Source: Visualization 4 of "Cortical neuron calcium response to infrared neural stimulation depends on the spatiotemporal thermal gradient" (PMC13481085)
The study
The authors heat cultured primary rat cortical neurons (from E18 Sprague Dawley embryos, 14 to 28 days in vitro) with a 1470 nm laser focused to a 15 µm spot, vary pulse duration and power, and measure intracellular calcium.

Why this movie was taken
It is a representative example of one pulse setting, 50 ms pulses at 19.1 mW (identified from the file number; no label in the frames gives the setting). Neurons are loaded with the calcium dye Calbryte-520 (green, brighter when calcium rises); widefield imaging at 20 Hz, 37 °C. The magenta outline marked 1 is the measured region over the targeted cell body; the lower panel plots its intensity against time (min:s). Minute one is baseline, minute two has laser pulses at 1 Hz, minute three is after stimulation. Laser heating can also cause brief optical dips in the signal (thermal lensing). Scale bar 10 µm; the picture seems stretched sideways.

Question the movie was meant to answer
Does calcium signal in the targeted neuron differ before, during and after the pulses, and if so, how?

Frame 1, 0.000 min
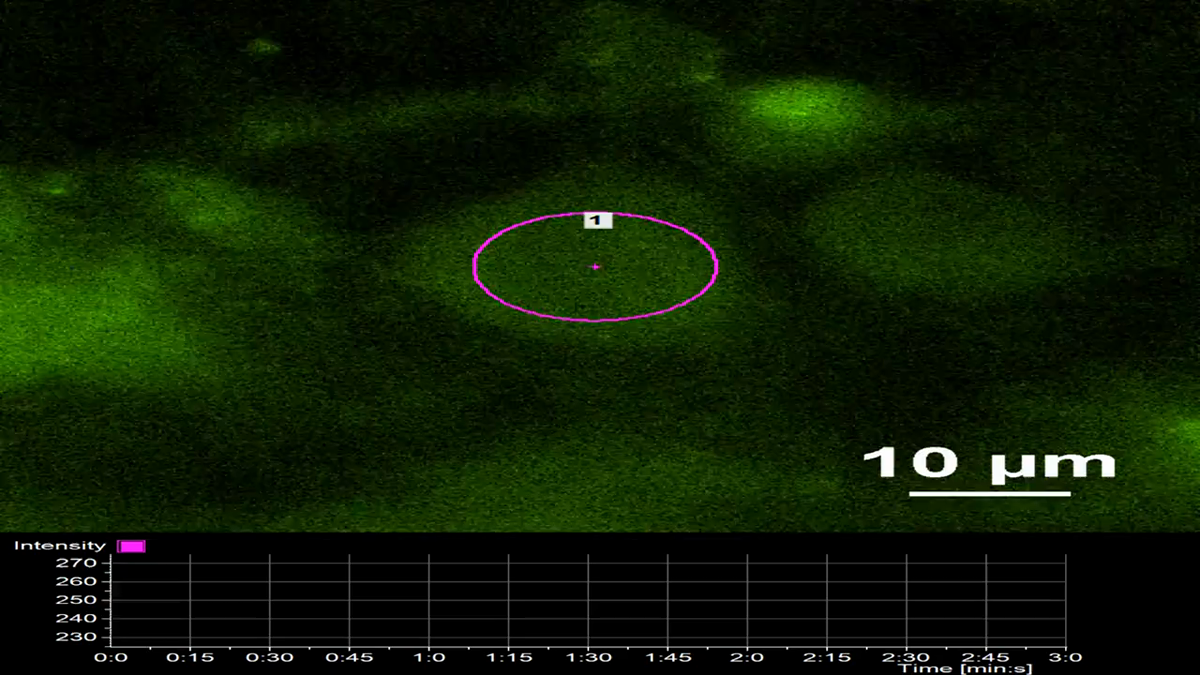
The system is a small patch of a cultured cortical network in which each neuron holds resting cytosolic calcium very low, typically around 100 nM, with pumps and exchangers at the plasma membrane and uptake into ER and mitochondria. When such a neuron fires, voltage-gated channels admit calcium and Calbryte-520 brightens within tens of milliseconds, then fades over a second or so as calcium is cleared. At 14 to 28 days, cultures like this usually have working synapses and often fire spontaneous bursts, so the baseline minute matters.

The experiment will heat the outlined cell body: water absorbs 1470 nm light, and in other work rapid warming has depolarised membranes through capacitance change, opened heat-sensitive channels, released stored calcium, or suppressed firing. Calcium could therefore rise, fall or stay level, and heat can also dim the dye or bend the light.

At this moment the targeted soma is probably at rest, since its dye signal is dim and even, much like the large neighbouring soma beside it. A smaller rounded body nearby and a cluster to the other side are brighter, but a single-wavelength dye cannot separate higher calcium from heavier loading or greater thickness. A faint neurite-like process crosses above the target. The trace is still empty, so spontaneous activity cannot yet be judged.

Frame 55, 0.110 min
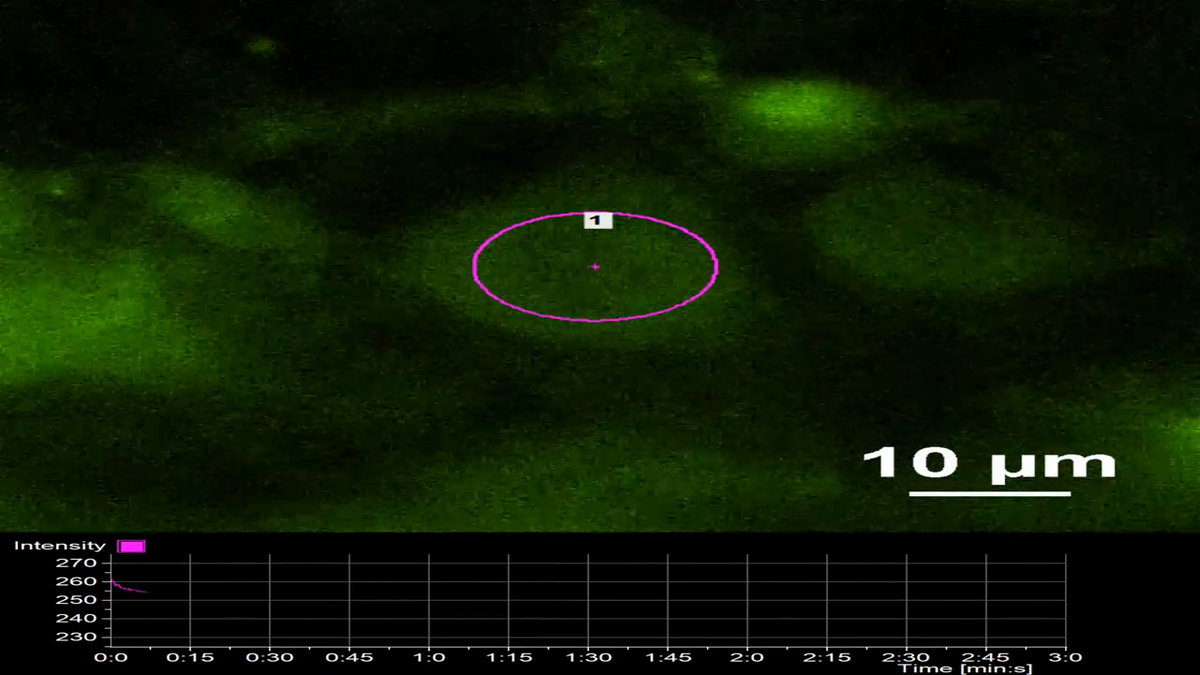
The targeted neuron stays quiet through these first 6.6 s: its trace shows no abrupt rise followed by a slower fall, the shape a burst of spikes would give. Instead the Calbryte-520 signal slides from about 261 to 254, dropping faster in the first two to three seconds and then flattening. A small shoulder early in the fall is too slight to call a calcium transient.

The laser is not due until minute one, so heating should not explain this loss of about 3%. The likeliest cause is dye bleaching as the excitation light comes on, with an easily bleached fraction going first. The soma could instead be clearing calcium left from a burst just before recording, since pumps and exchangers also give a slowing decay. The neighbouring cells show no clear flash either, so no network burst is evident. A pulse response will have to be judged against this sloping baseline.

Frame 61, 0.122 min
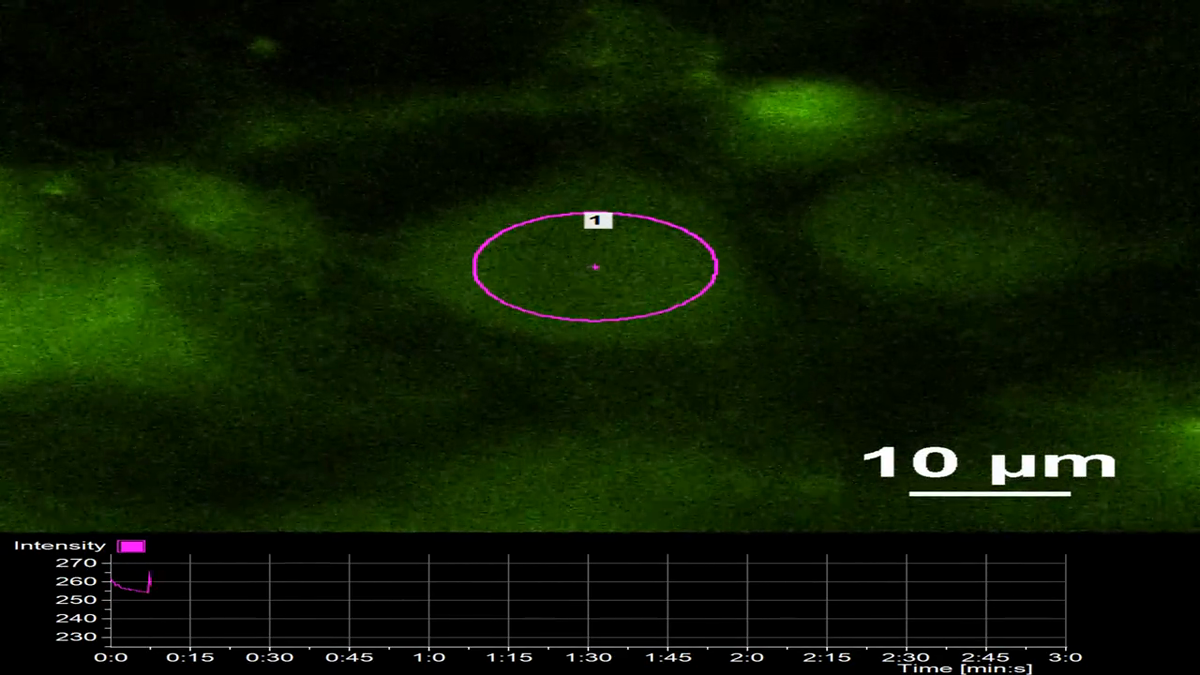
The targeted neuron has probably just fired within a spontaneous network burst, about 7 s in and well before the laser is due. Its Calbryte-520 signal jumps from about 254 to 265, roughly 4%, within a few camera frames, and is already back near 258. That fits action potentials opening voltage-gated channels and admitting calcium, which buffers, pumps and exchangers then begin to remove. The trace cannot give the number of spikes.

The large neighbouring soma and the blurred cell below brighten at the same moment, in proportion about as much as the target, so synaptic input has probably recruited several cells together. The dim gaps lighten too, probably because out-of-focus neurites carry the same burst and add light to the measured rise. A brief lamp flicker is unlikely, since it would lift every cell in proportion and the brightest rounded cell hardly changes.

This decay is much faster than the opening slide, which favours bleaching over leftover calcium as the cause of that slide. Spontaneous transients now set the comparison: during stimulation, a single rise would not by itself show a laser response.

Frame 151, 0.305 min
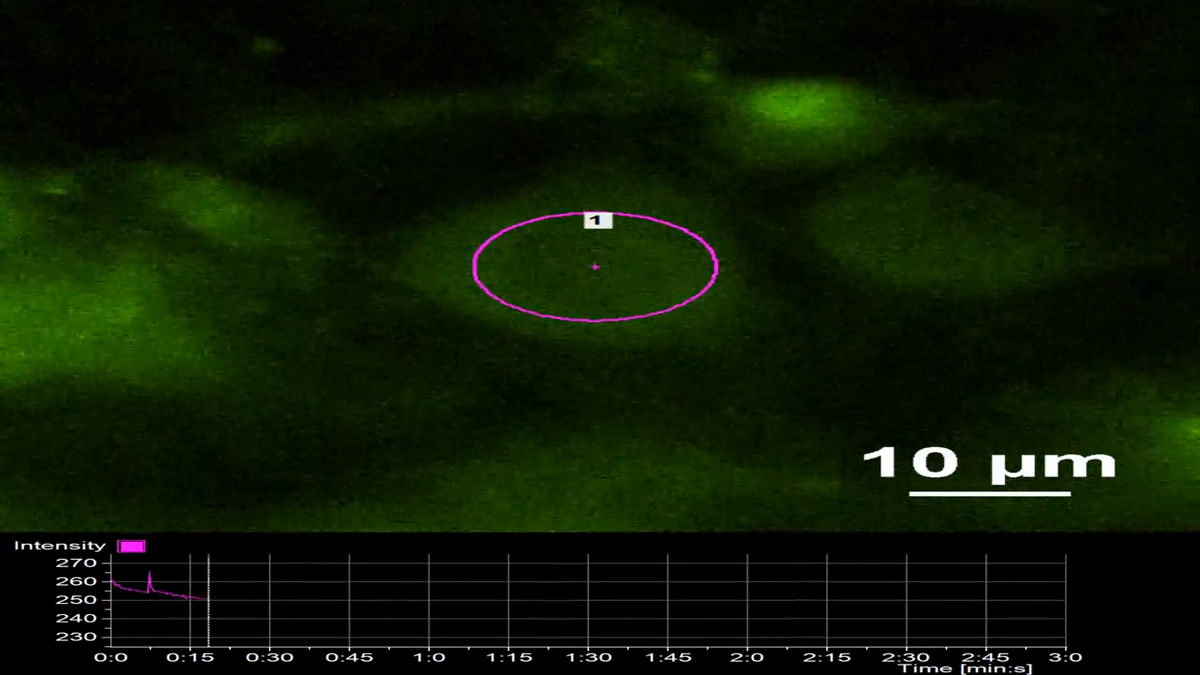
The targeted neuron has cleared its calcium load and fallen quiet again. After the peak near 265, its Calbryte-520 signal drops steeply to about 256 within roughly a second, then merges more gradually into the old slope. That quick-then-slow return supports a real calcium transient over a lamp flicker. Buffers, membrane pumps and exchangers, and uptake into stores probably share the clearance, but the trace cannot separate them.

No second transient follows in the next 10 s or so, so the neuron's spontaneous firing looks sparse, at least for bursts large enough to register. The neighbouring somata show no clear flash either, though brief ones could be missed.

The signal keeps sliding to about 250, below its level before the burst. This steady loss without heating, resuming after the burst, best fits continued dye bleaching, though a slow fall in resting calcium or dye leakage could add to it.

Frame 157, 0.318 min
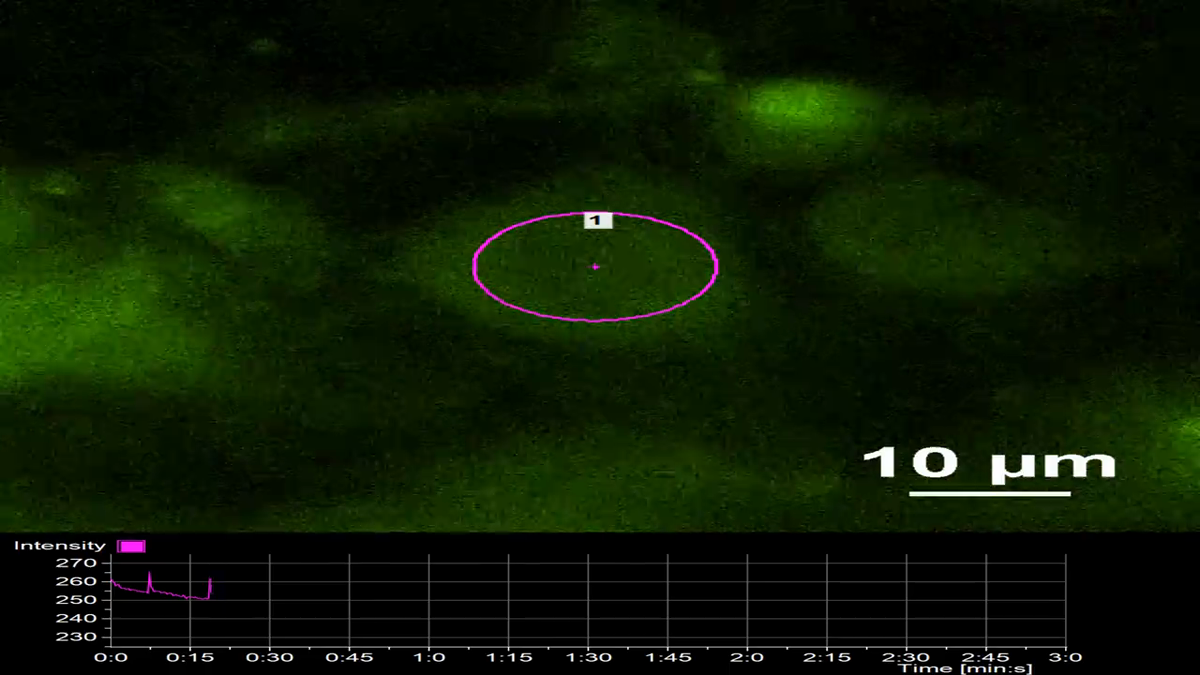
The targeted neuron has probably fired a second spontaneous burst, about 11 to 12 s after the first and still some 40 s before the laser is due. Its Calbryte-520 signal shoots from about 250 to 261 or 262 within a fraction of a second, a 4 to 5% rise much like the first. Such similar steps suggest a repeating event, with action potentials admitting a comparable calcium load each time. The soma already looks dimmer than at its brightest, so clearance has probably begun, though the trace does not yet resolve the fall.

The large neighbouring soma and the blurred cell below the target flash at the same moment, the neighbour at least as strongly in proportion as the target, so this is best read as a network burst carried by synapses. The dim gaps lighten too, so light from out-of-focus active neurites probably adds to the measured rise, but the brightest rounded cell gains only a few percent, which a lamp flicker would not do. Any later pulse response must stand out from this recurring shared activity.

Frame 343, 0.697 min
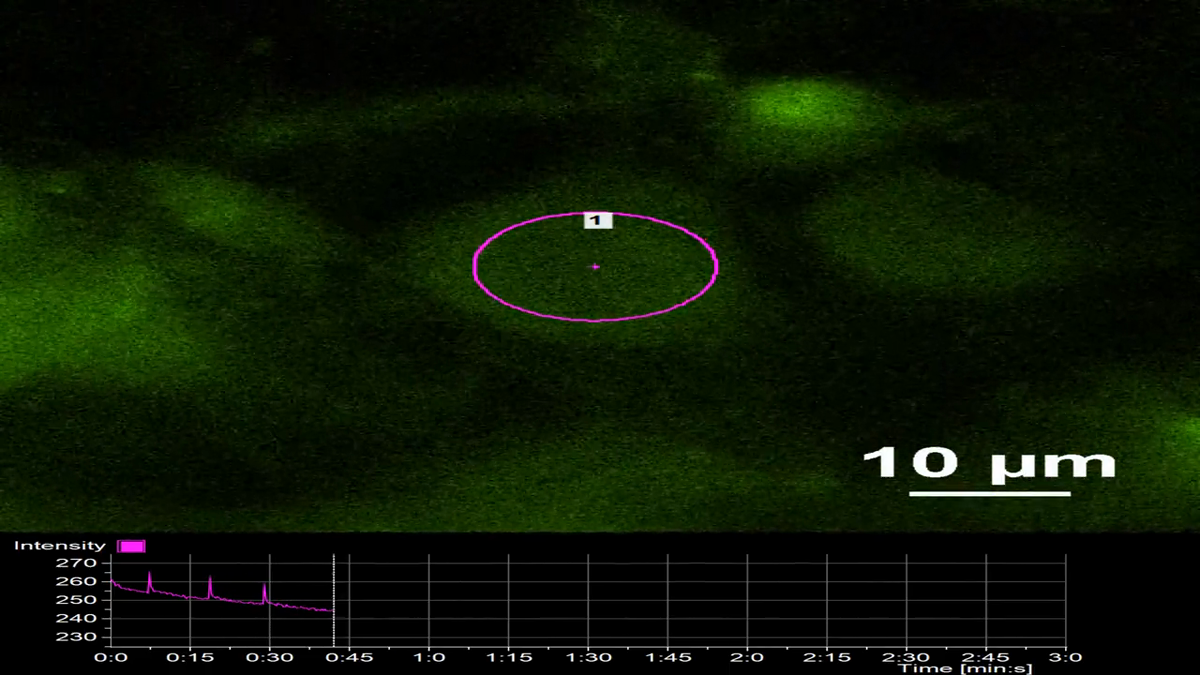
The targeted neuron has cleared its second calcium load and fired a third probable burst near 29 s, still without laser. Its Calbryte-520 signal jumps from about 248 to 258, roughly 4%, then falls most of the way back within about a second. The three steps are nearly equal and the gaps are about 11 and 10 s, so this looks like a slow, irregular rhythm delivering a similar calcium load each time. In other cortical cultures, synaptic excitation ignites such bursts, while vesicle depletion and calcium-activated potassium currents help end them and delay the next. The large neighbouring soma brightens with the target near 29 s, and the blurred cell below lightens faintly, so this burst was probably shared as well.

The neuron has now been quiet for about 13 s, slightly longer than either gap, so a short silence during stimulation would not by itself show suppression. The falling peaks mostly follow the sinking baseline, now near 244, which fits continued bleaching better than weakening bursts.

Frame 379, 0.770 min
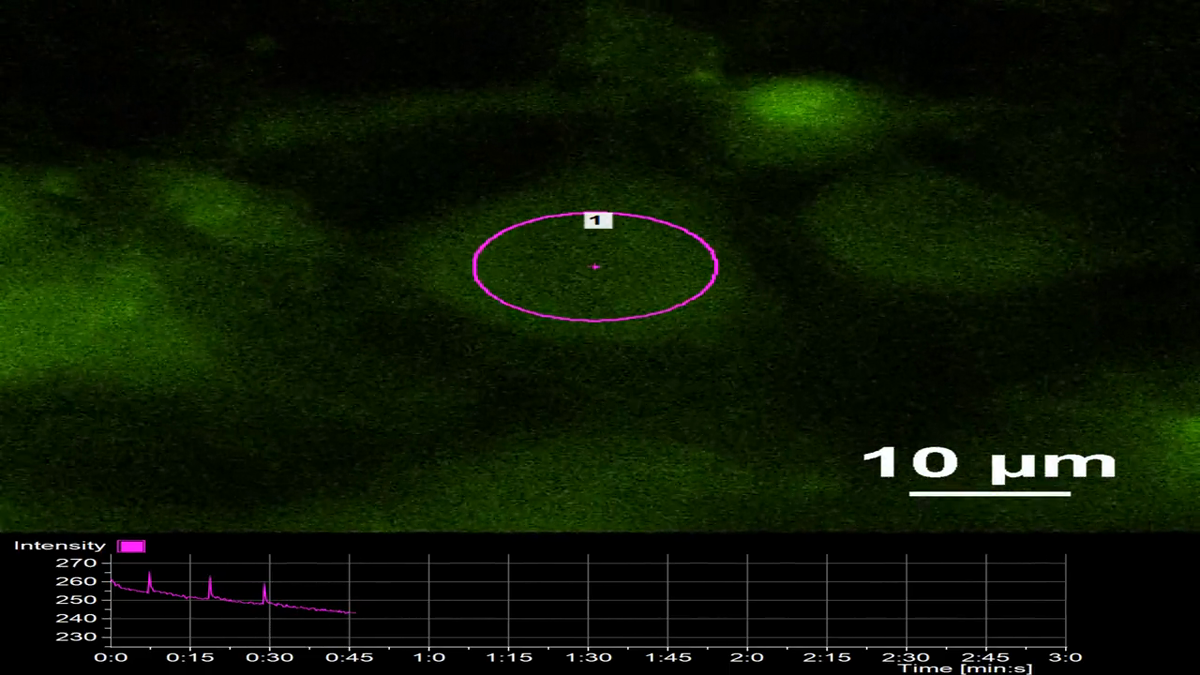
The targeted neuron stays silent, now about 17 s after its third burst and clearly past the earlier gaps of 11 and 10 s. Its trace shows no new calcium step, only a slide from about 244 to 243, and no neighbouring soma flashes. No laser is due for another 14 s or so, so this lengthened pause is spontaneous: the rhythm is looser than the first three bursts suggested. The network may simply not have reached the level of synaptic drive that ignites a burst, or slow recovery of vesicles and potassium currents may be holding it back; slow phototoxic or dye-related quieting is also possible, but one long gap cannot show it.

The signal still sinks by about 0.26 per second, only somewhat slower than the 0.34 between the second and third bursts, so bleaching is easing but continues. With so few bursts, the baseline rate is poorly defined, so silence of this length during the pulses would be weak evidence for heat-induced suppression.

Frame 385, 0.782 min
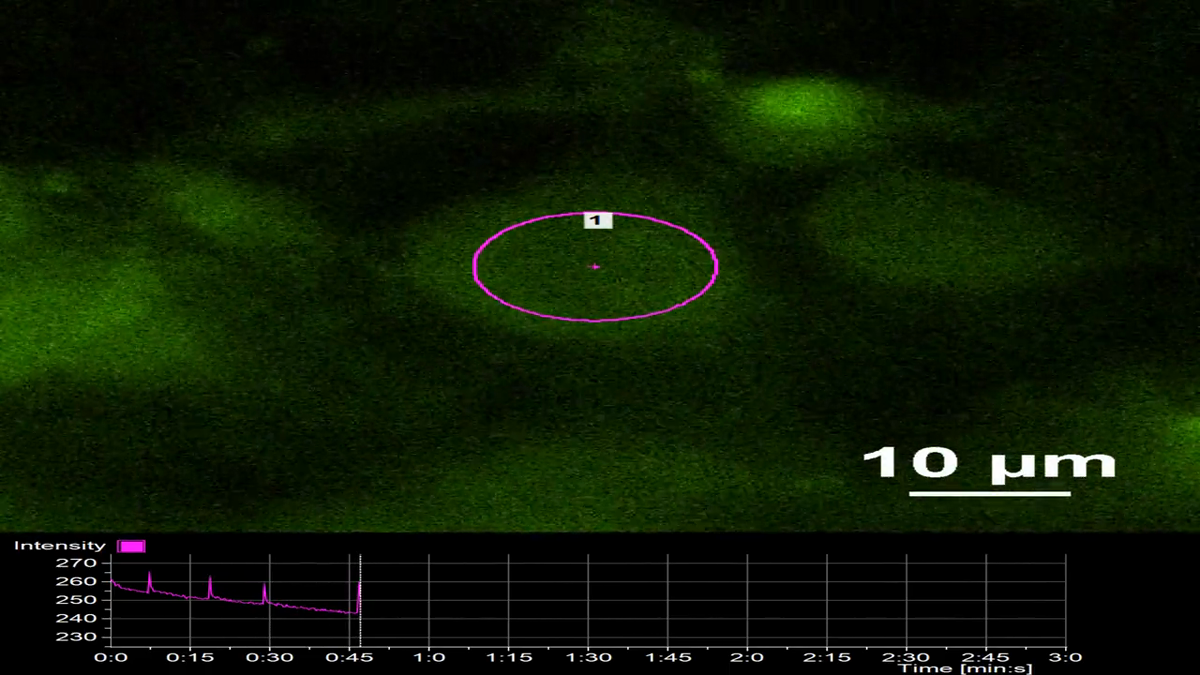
The targeted neuron has probably fired a fourth burst, about 17 to 18 s after the third, and this time admitted a larger calcium load. Its Calbryte-520 signal jumps from about 243 to 260, roughly 7% against 4 to 5% before, with the soma brightest first and already dimming as clearance begins. The network may have used the longer pause to refill vesicles and shed potassium currents, so that more spikes fired once the burst ignited. This weakens the idea of phototoxic quieting, and the earlier suggestion of near-equal calcium loads no longer holds.

The large neighbouring soma and the blurred cell below flash together with the target, more strongly than in any earlier burst, so the extra activity belongs to the network and not to this cell alone. Thick processes running up to the target soma, probably dendrites, light up too, along with the dim gaps, so out-of-focus neurites may inflate the step. The laser is not due until minute one, so the burst is probably spontaneous.

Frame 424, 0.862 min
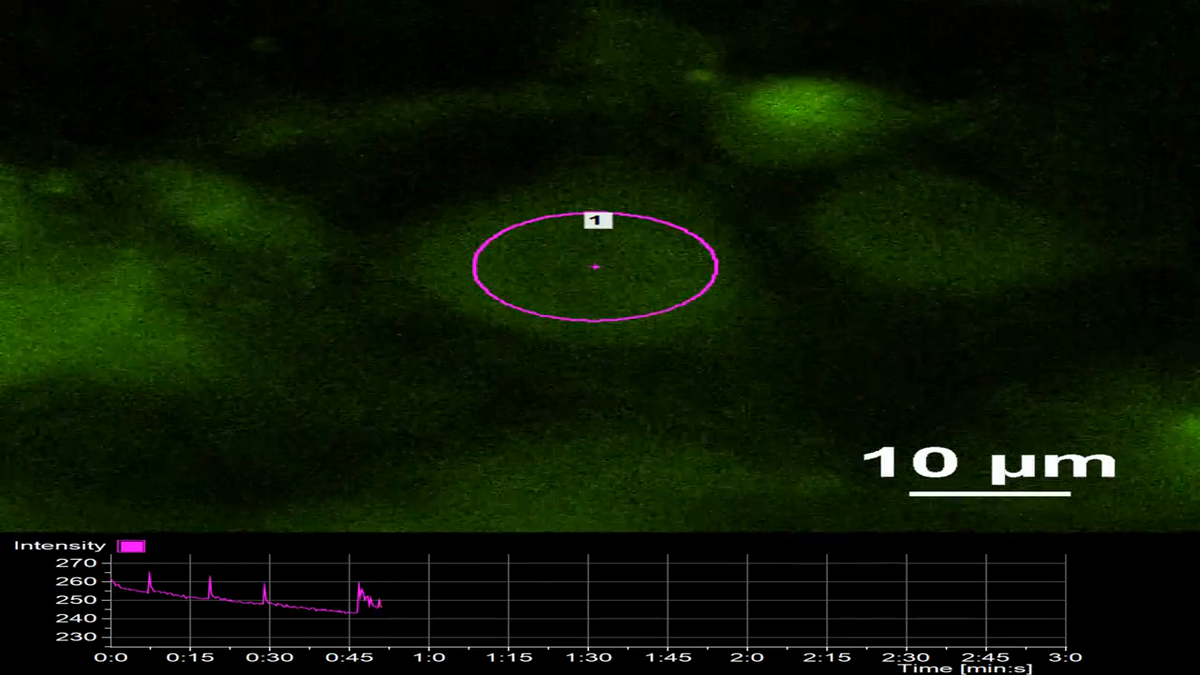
The targeted neuron has turned its fourth burst into a cluster, keeping calcium raised for about 4 s instead of the earlier one. Its Calbryte-520 signal falls from about 260 in uneven steps, with small rebounds on the way, the latest from about 246 to 250. It has not returned to the pre-burst 243. Clearance is probably being interrupted by further spike volleys, each admitting a smaller calcium load.

Recurrent excitation can make a burst reverberate like this; in small cultured networks one spike has set off reverberating activity lasting 2 to 5 s [PMC4446271], and lingering NMDA-receptor current may help sustain it. The large neighbouring soma stays raised with the target through the first second or so, dims with it, and shares the latest rebound, so the volleys appear to circulate through the network.

The laser is not due for about 9 s, and neighbours join in, so this cluster is probably spontaneous.

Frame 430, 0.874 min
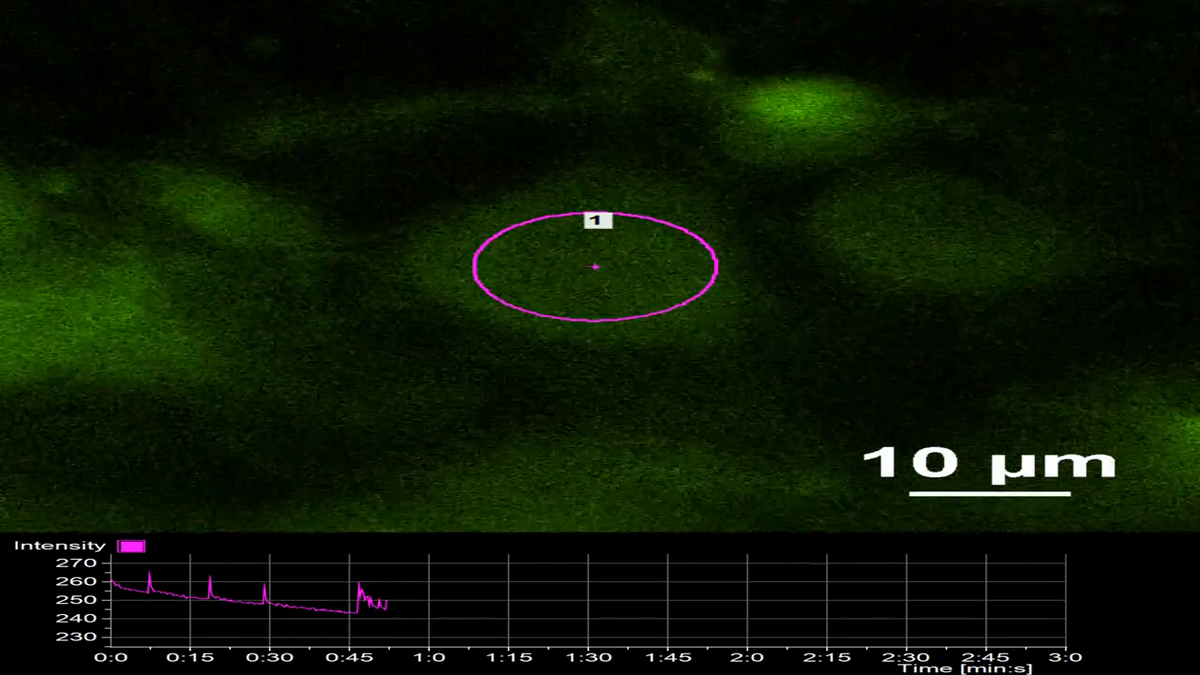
The targeted neuron has probably fired another volley with the network, prolonging the cluster. After the last rebound, clearance brought its Calbryte-520 signal down to about 245, close to the pre-burst 243, before the trace jumped back to about 250. That 2% step probably understates the event: the soma itself flashes about as strongly as in the bursts near 0:07 and 0:19, so the sparsely sampled trace seems to have missed its peak. The soma is dim again within a few tenths of a second, so buffers and pumps still handle the load quickly.

The large neighbouring soma and the blurred cell below flash at the same moment and at least as strongly as in those earlier bursts, which makes reverberating synaptic drive much likelier than heating confined to the target. The dim gaps lighten too, as expected if out-of-focus neurites take part. With its calcium this far cleared, the network could still ignite another near-full burst, so its synapses were not yet exhausted.

